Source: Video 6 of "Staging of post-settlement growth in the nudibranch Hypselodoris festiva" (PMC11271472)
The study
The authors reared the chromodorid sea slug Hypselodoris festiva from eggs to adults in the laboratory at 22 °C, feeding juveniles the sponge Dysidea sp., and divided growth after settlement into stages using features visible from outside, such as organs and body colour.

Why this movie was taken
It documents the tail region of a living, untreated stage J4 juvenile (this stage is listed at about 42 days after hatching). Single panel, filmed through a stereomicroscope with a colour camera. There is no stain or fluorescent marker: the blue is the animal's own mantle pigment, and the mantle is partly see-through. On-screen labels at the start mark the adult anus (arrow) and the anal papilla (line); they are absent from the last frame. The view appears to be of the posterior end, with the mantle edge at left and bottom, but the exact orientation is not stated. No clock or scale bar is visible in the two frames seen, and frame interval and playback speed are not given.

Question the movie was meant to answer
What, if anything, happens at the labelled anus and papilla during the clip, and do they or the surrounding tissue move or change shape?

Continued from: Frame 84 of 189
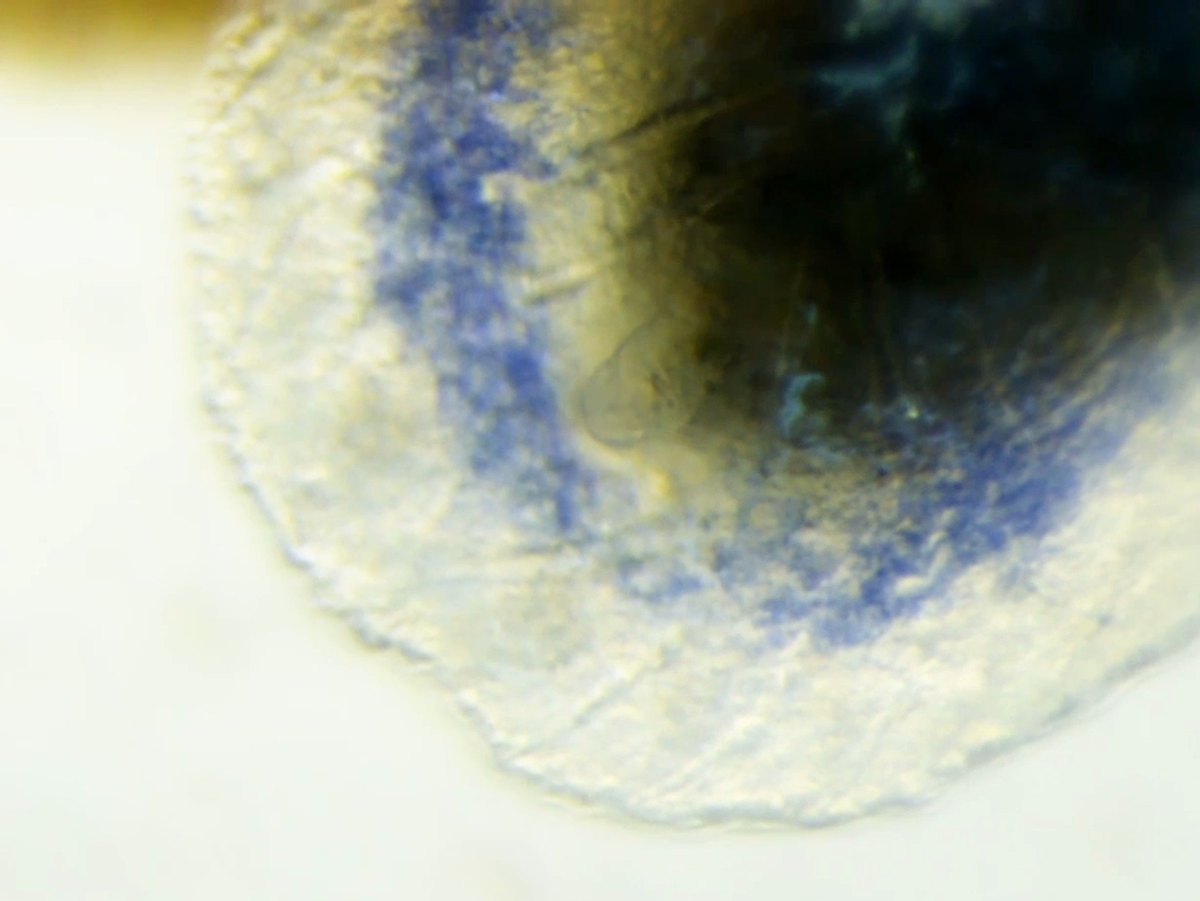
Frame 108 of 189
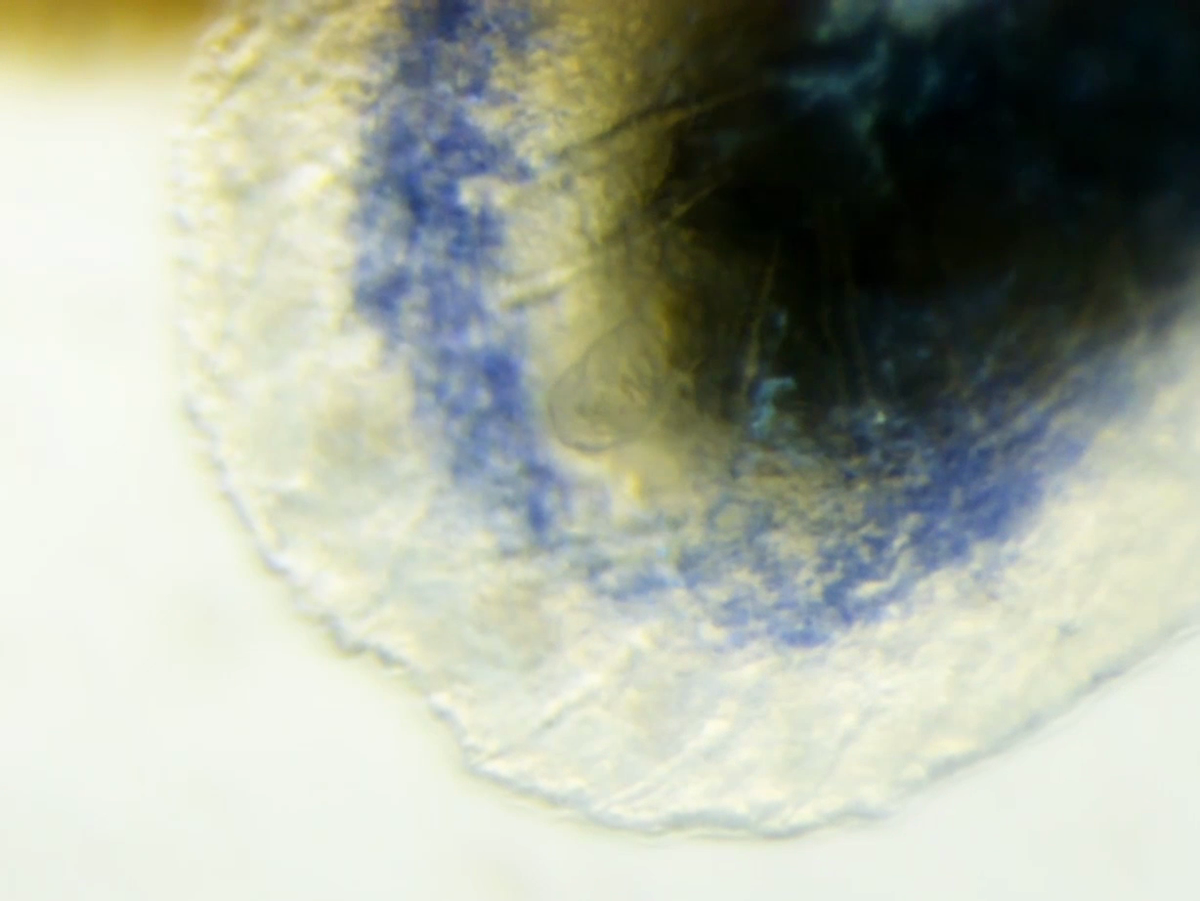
A new load of waste appears to be collecting in the tip of the anal papilla while the outlet stays shut. From about frame 90 the smooth, empty tip darkens again: small brownish grains gather in its middle, and by 108 they form a distinct patch just behind the rim. The crease along the tip also deepens, as a closed lip would when something presses on it from inside. The same region was clear after the last expulsion, so the darkening is more likely delivered by the intestine than built from skin folds, although some folding of the gut lining around the load is possible.

The filling is gradual, over about twenty frames, unlike the one- or two-frame exit seen before. Slow delivery followed by quick release would fit cilia or weak gut waves bringing material to a closed end, where it is held until the outlet opens. No wave travelling along the gut can be made out in the papilla, so how the waste arrives is not shown.

Fine streaks over the dark viscera become clearer, perhaps from a small tilt. The tail drifts outward with the papilla at nearly the same rate and slows toward the end of the interval. No waste leaves the anus.

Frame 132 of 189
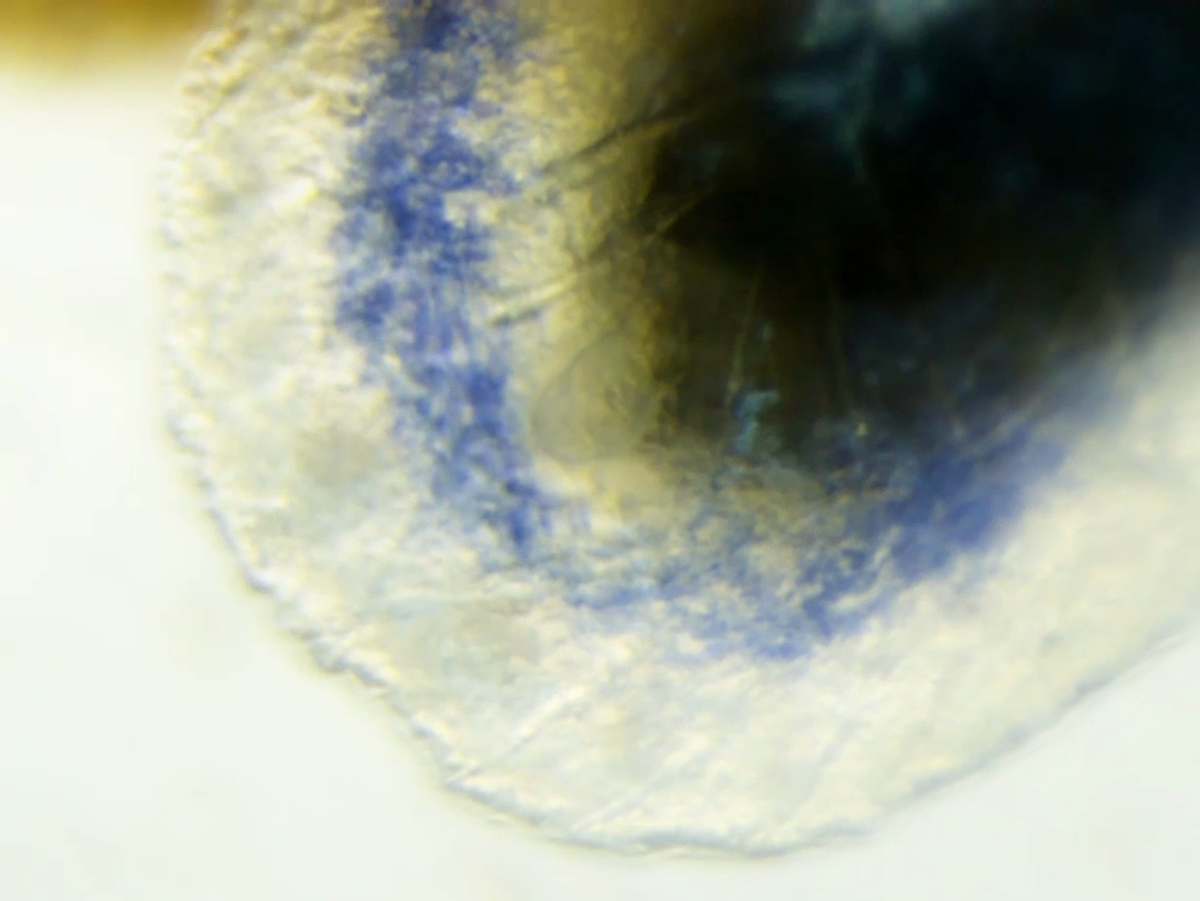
The juvenile defecates a second time. The dark patch held in the tip of the papilla slides to the rim by 111 and crosses it at 113, leaving the tip smooth and empty. A greyish streak then shoots straight over the pigment band and clear mantle, reaches the rim by about 115, and is in the water by 117. It covers up to about one papilla width per frame, while the tail moves by about one hundredth of that. It follows the same line as the first expulsion, and reaches the same distance beyond the animal 58 frames after the first one did.

Slow filling, an abrupt exit and an immediately empty tip suggest that the outlet opens briefly and the end of the gut or papilla wall squeezes the load out. Neither the open slit nor the muscle can be seen. Afterwards the papilla remains an even, blunt mound.

The tail slows around the release and then drifts outward more quickly. From about 114 the dark visceral mass beside the papilla also recedes, leaving brownish, more translucent tissue while the skin folds and turquoise surface patch keep nearly the same arrangement. Contraction of the body wall or gut could draw the digestive gland forward, though tilt, which shifts deep and shallow layers differently, remains an alternative.

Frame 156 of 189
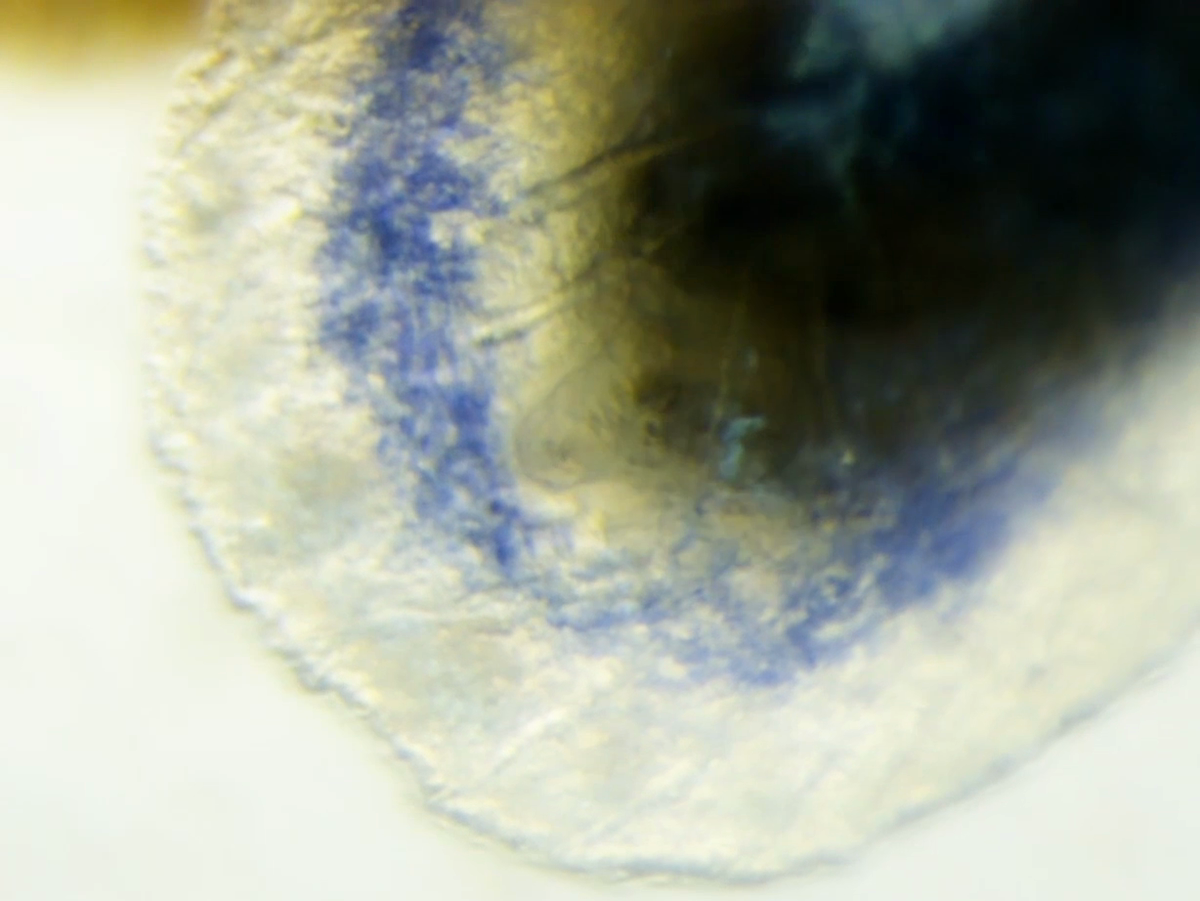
The papilla fills for a third time while its outlet stays closed. The tip is smooth and empty until about 140; then a brownish shadow moves into it, and by 146 to 156 fine dark grains have settled behind the rim in the same place where the previous load waited. These are better read as waste arriving from the intestine than as skin folds, because that spot was cleared at the last release. A faint, ring-like crease around them may be the gut lining or lip gathered around a closed outlet.

The shadow enters from the papilla's visceral side, as expected if the intestine delivers waste down the papilla toward the anus at its tip. The arrival takes only a few frames, and the load is then held. The tip becomes slightly tapered while it fills, which could reflect muscle tone in its wall or tilt.

The dark viscera withdraw further from the papilla, and a broad, brownish, translucent zone opens between them. The papilla, pigment patches and turquoise surface patch keep nearly the same spacing as the whole tail eases outward, so this shift is again probably deeper than the skin. No waste leaves the anus in this interval.

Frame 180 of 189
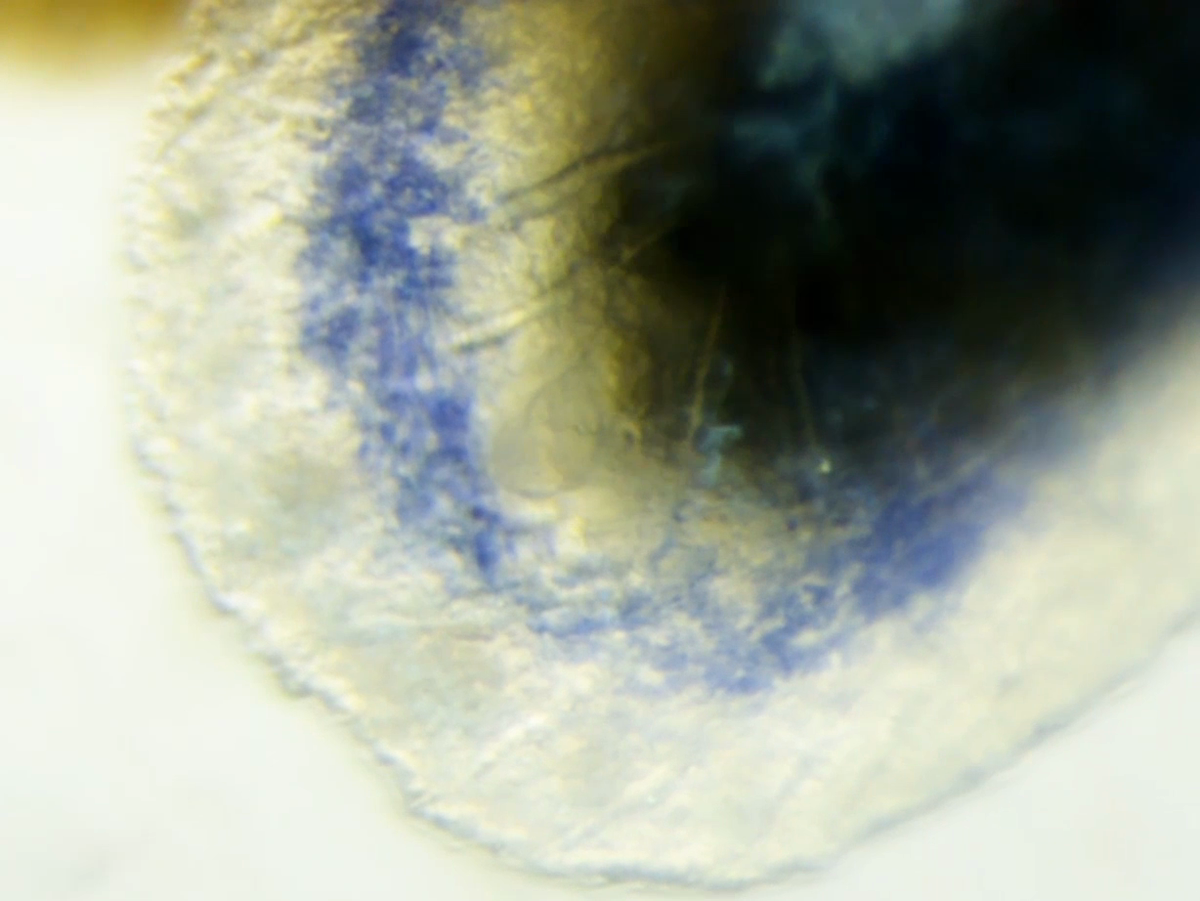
The juvenile expels a third, darker load, and the whole act is visible. Through about 168 the waste in the papilla's tip darkens and gathers into a compact brown clump. It shifts toward the rim at 169 and 170, crosses it at 171 as a stretched smear, and by 172 lies over the pigment band, leaving the tip smooth and broad. The streak crosses the clear mantle at 173 and 174, bulges past its rim at 175 and moves away through the water from 176. It travels half to one papilla width per frame along the same line as the two earlier expulsions, and passes the same point beyond the animal about 59 frames after the second.

The pigment and skin folds hold their pattern throughout, so the movement is that of loose waste. A squeeze by the end of the gut together with brief opening of the anus is the likely cause, though neither muscle nor an open slit is resolved. Loading before release and emptying in a single step indicate a store-and-release outlet.

The tail slows after the release, as it did after the others. The dark viscera spread partly back, narrowing the translucent zone beside the papilla to an amber-brown strip, so their withdrawal was reversible; straight streaks over them sharpen, and tilt could contribute.

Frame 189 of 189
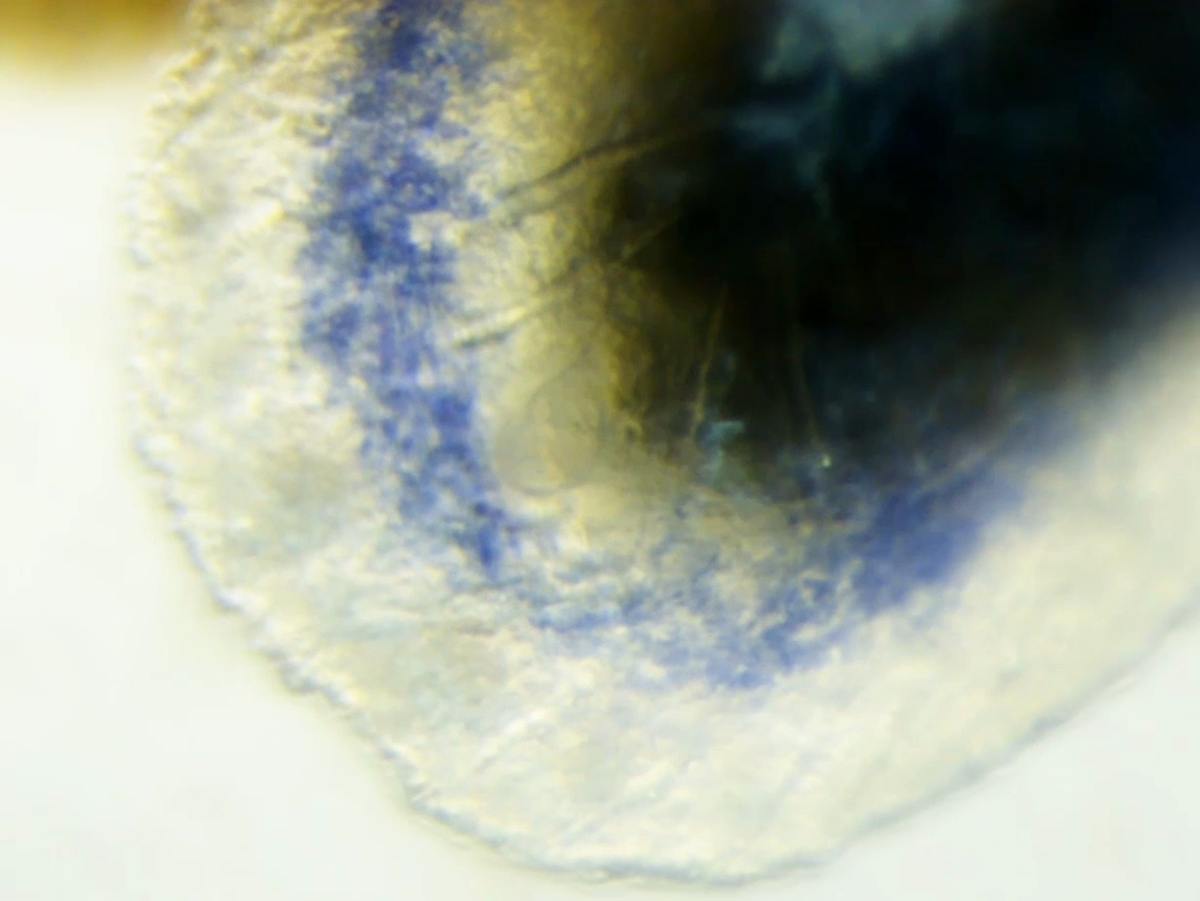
The juvenile is again between releases as the clip ends. The anal papilla keeps the smooth, rounded tip left by the last expulsion, with no dark contents gathering behind its rim and no new waste over the mantle. This is the expected state of the cycle: after the two earlier expulsions, the tip stayed clear for about 30 frames before it filled again, and these nine steps fall within that time.

The small dark marks on the papilla's visceral side barely change, so they are probably fixed folds or deeper gut. The tail's outward drift has almost stopped, with the mantle margin, skin folds and pigment band nearly in place. The dark viscera have spread a little farther back toward the papilla, though the amber-brown strip between them remains.

Across the clip, the outlet fills slowly, empties abruptly and closes, three times. The authors' label marks the first release, and the later two can be followed from the papilla's tip to the water without any label. Defecation through the adult anus at stage J4 is therefore shown directly. The muscle action that drives it has to be inferred, since neither contraction nor an open slit can be resolved.

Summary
The tail of this J4 juvenile carries the end of the gut: an anus at the tip of a soft, translucent papilla between the mantle pigment band and the dark viscera, probably digestive gland. The movie shows this outlet at work. It fills, holds and empties three times.

No clock is visible, so times are frames. The first load leaves the papilla's tip at 40–42, where the authors label it; 42–59 is one held picture, and at 60 the waste is already in the water. A second load gathers in the tip from about 90, crosses the rim at 113 and is in the water by 117. A third and darkest load gathers from about 143, crosses the rim at 171 and leaves the mantle edge at 175–176. After each release the tip is smooth and empty. All three streaks take the same straight path over the pigment band and clear mantle, the later two at about half to one papilla width per frame, while the tail drifts at about a hundredth of a width.

The tail eases outward through the clip, slowing around each release. The amber object outside stays put, so the animal is moving. The dark viscera recede from the papilla from about 114 to 156 and then partly return. Contraction of gut or body wall could do this, as could tilt.

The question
The movie answers the main part of it. Waste leaves through the labelled adult anus, at the tip of the papilla, three times (40–42, 111–113, 170–172), and can be followed to open water (60–65, 114–120, 173–178). The adult anus is therefore a working outlet at stage J4. The papilla's changes between smooth and marked states mostly report its contents: dark grains and a deeper rim crease while it is loaded, a smooth tip once it has emptied (108 versus 114; 170 versus 173). Smaller changes of outline may be muscle tone, but tilt and focus are not excluded. The surrounding skin mainly travels with the tail, and the viscera probably shift beneath it.

What drives the expulsion is not shown. No open slit, sphincter or travelling gut wave is resolved, so brief opening of the anus with a squeeze from behind is an inference from the speed.

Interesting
1. The releases are regular: waste passes the same point outside the animal at 60, 118 and 177, so 58 and 59 frames apart. A pacemaker in the gut could set this, with each wave delivering a load and triggering release. In chick embryos, waves arriving from the hindgut trigger contraction of the cloaca (PMC10245550). Confidence in the regularity is moderate, with only two intervals; in a gut pacemaker it is low. Longer, clocked recordings of intestine and papilla together would test whether each release follows a wave.

2. All three loads leave along the same line and keep moving well beyond the mantle rim. A directed jet, or a steady current over the tail from cilia or gills, could carry waste away from the gills. Confidence that the path repeats is high; the cause is unknown. Tracer particles in the water, followed with and without defecation, would separate the two.

3. Diffuse greyish patches in the clear mantle rim travel with the tissue (41, 132, 189). They could be developing mantle dermal formations, in which chromodorids, including Hypselodoris, store defensive chemicals from their diet (PMC3631210). I am fairly sure they belong to the animal, but unsure of their identity. Histology, and chemical analysis of mantle rims from Dysidea-fed juveniles at successive stages, would test this.

